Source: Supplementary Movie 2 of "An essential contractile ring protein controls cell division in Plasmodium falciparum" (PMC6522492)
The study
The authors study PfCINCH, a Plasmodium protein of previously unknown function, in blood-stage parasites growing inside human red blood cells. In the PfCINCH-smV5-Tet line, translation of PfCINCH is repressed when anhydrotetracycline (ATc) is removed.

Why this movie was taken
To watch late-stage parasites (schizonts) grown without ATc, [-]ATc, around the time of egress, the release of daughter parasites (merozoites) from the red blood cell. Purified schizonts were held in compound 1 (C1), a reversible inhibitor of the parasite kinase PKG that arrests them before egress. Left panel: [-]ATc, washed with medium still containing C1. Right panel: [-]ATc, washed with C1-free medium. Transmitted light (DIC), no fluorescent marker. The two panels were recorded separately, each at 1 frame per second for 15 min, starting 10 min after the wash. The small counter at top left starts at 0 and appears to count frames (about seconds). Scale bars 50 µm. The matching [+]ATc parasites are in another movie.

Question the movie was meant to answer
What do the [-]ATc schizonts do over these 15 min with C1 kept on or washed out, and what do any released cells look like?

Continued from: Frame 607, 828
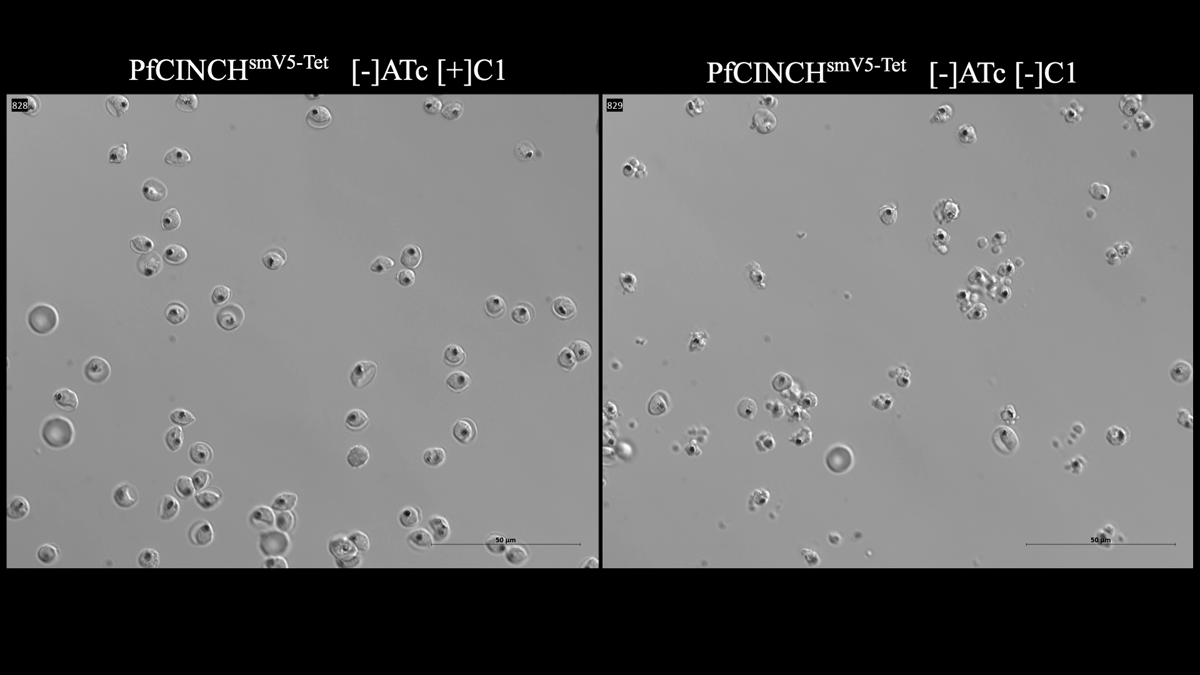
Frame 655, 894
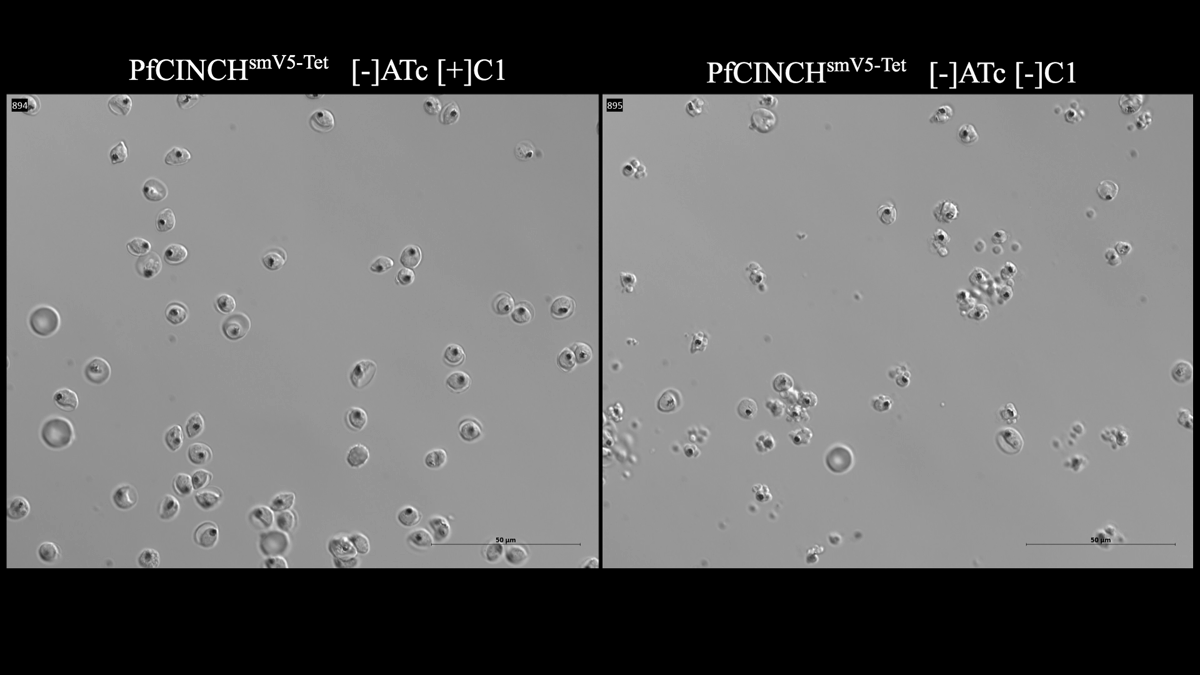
Late schizonts are still rupturing their host cells about 24.9 min after the C1 wash, and daughter release remains mostly incomplete. Beside the pieces of the divided oval parasite, a rounded, pigmented schizont shows lobes inside its outline from about clock 842 and keeps that outline until about clock 868. By 881 it has opened into a lobed clump around its haemozoin.

At the field edge beyond the cluster near the uninfected red cell, a blurred bright mass gives way to a loose spread of small bodies between about clock 836 and 862. This is the nearest thing yet to scattering, probably single merozoites or small fused groups, though an already loosened clump may simply have settled into focus. Some PfCINCH-depleted daughters therefore probably do separate.

The first two rosettes still hold after about 13 and over 12 min, favouring incomplete severing at their bases. The large cell beside the upper cluster stays spiky, with its parasite still bounded inside, so it has not egressed.

A few C1-free schizonts remain smooth-rimmed. No C1-treated parasite clearly egresses by the end, as PKG inhibition predicts.

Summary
Each infected red cell encloses a schizont inside a vacuole, with haem stored as haemozoin. PKG activity leads to SUB1 discharge, then vacuole and red-cell rupture. Daughters must also be severed at their bases by the contractile basal complex, which contains PfCINCH and needs it for segmentation (PMC10317984). With C1 present, parasites only turned and drifted, keeping their pigment and host rims through clock 894. Without C1, the first PfCINCH-depleted schizont had lost its host outline by clock 112, about 11.9 min after the wash, and a second by clock 158. Ruptures came singly at first, then in two groups around clock 414–441 and 467–487, and continued to about clock 881; about 30 parasites opened, some inside clusters and less certain. Several rounded up, with lobes visible, seconds before the rim went. Most left lobed clumps around haemozoin. The first two stayed gathered for over 12 min, whereas other clumps shed bodies or divided from about clock 368 onward. A few schizonts never opened, including the capped cell near the top and a large one beside the upper cluster whose host cell became spiky.

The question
The egress result is clear: with C1 kept on, no parasite clearly egressed (compare clocks 0 and 894); with C1 washed out, most of the schizonts ruptured their host cells (clocks 112, 158, 237, 421–441, 487, 507, 881). PfCINCH-depleted parasites can therefore complete PKG-dependent egress. Released parasites mostly looked like clumps of a few large lobes holding their pigment (clocks 224, 408, 572, 894), with partial shedding. In the matching [+]ATc movie, C1 washout instead released sprays of many small, separate merozoites; one spread to about 30 µm across, while the first [-]ATc rosette was still only about 10 µm across at the end. Clumping therefore goes with PfCINCH loss. It fits daughters left joined at the residual body, but DIC cannot show their bases. A faint ring around the first rosettes was no longer evident by about clock 408 while they stayed together, which weakens retained membrane as the explanation; adhesion is not excluded.

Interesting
First, sharply focused bodies shed near the upper cluster look nearly 3 µm wide, against roughly 1.7 µm by eye for scattered [+]ATc merozoites in the same optics. They are probably fused daughters: the paper's electron-microscopy rendering of a PfCINCH-deficient schizont shows one membrane enclosing more than one nucleus and more than one set of rhoptries. Confidence is moderate, because few bodies lie in focus. Test by membrane, DNA and rhoptry staining of released bodies.

Second, clumps vary: some rosettes hold for over 12 min while the oval parasite divides within about 20 s of opening. Severing may be incomplete to different degrees, perhaps through uneven knockdown. I am fairly sure of the variation, unsure of its cause. Test by measuring residual PfCINCH in single cells against clump cohesion, and by gentle shear.

Third, the large host cell beside the upper cluster crenates from about clock 760 without releasing its parasite. Neighbours that had burst, or the glass, may have stressed it, or its own egress program may have stalled. Confidence in any cause is low. Test with vacuole-membrane and host-membrane markers during C1 washout, and see whether uninfected cells near ruptures also crenate.

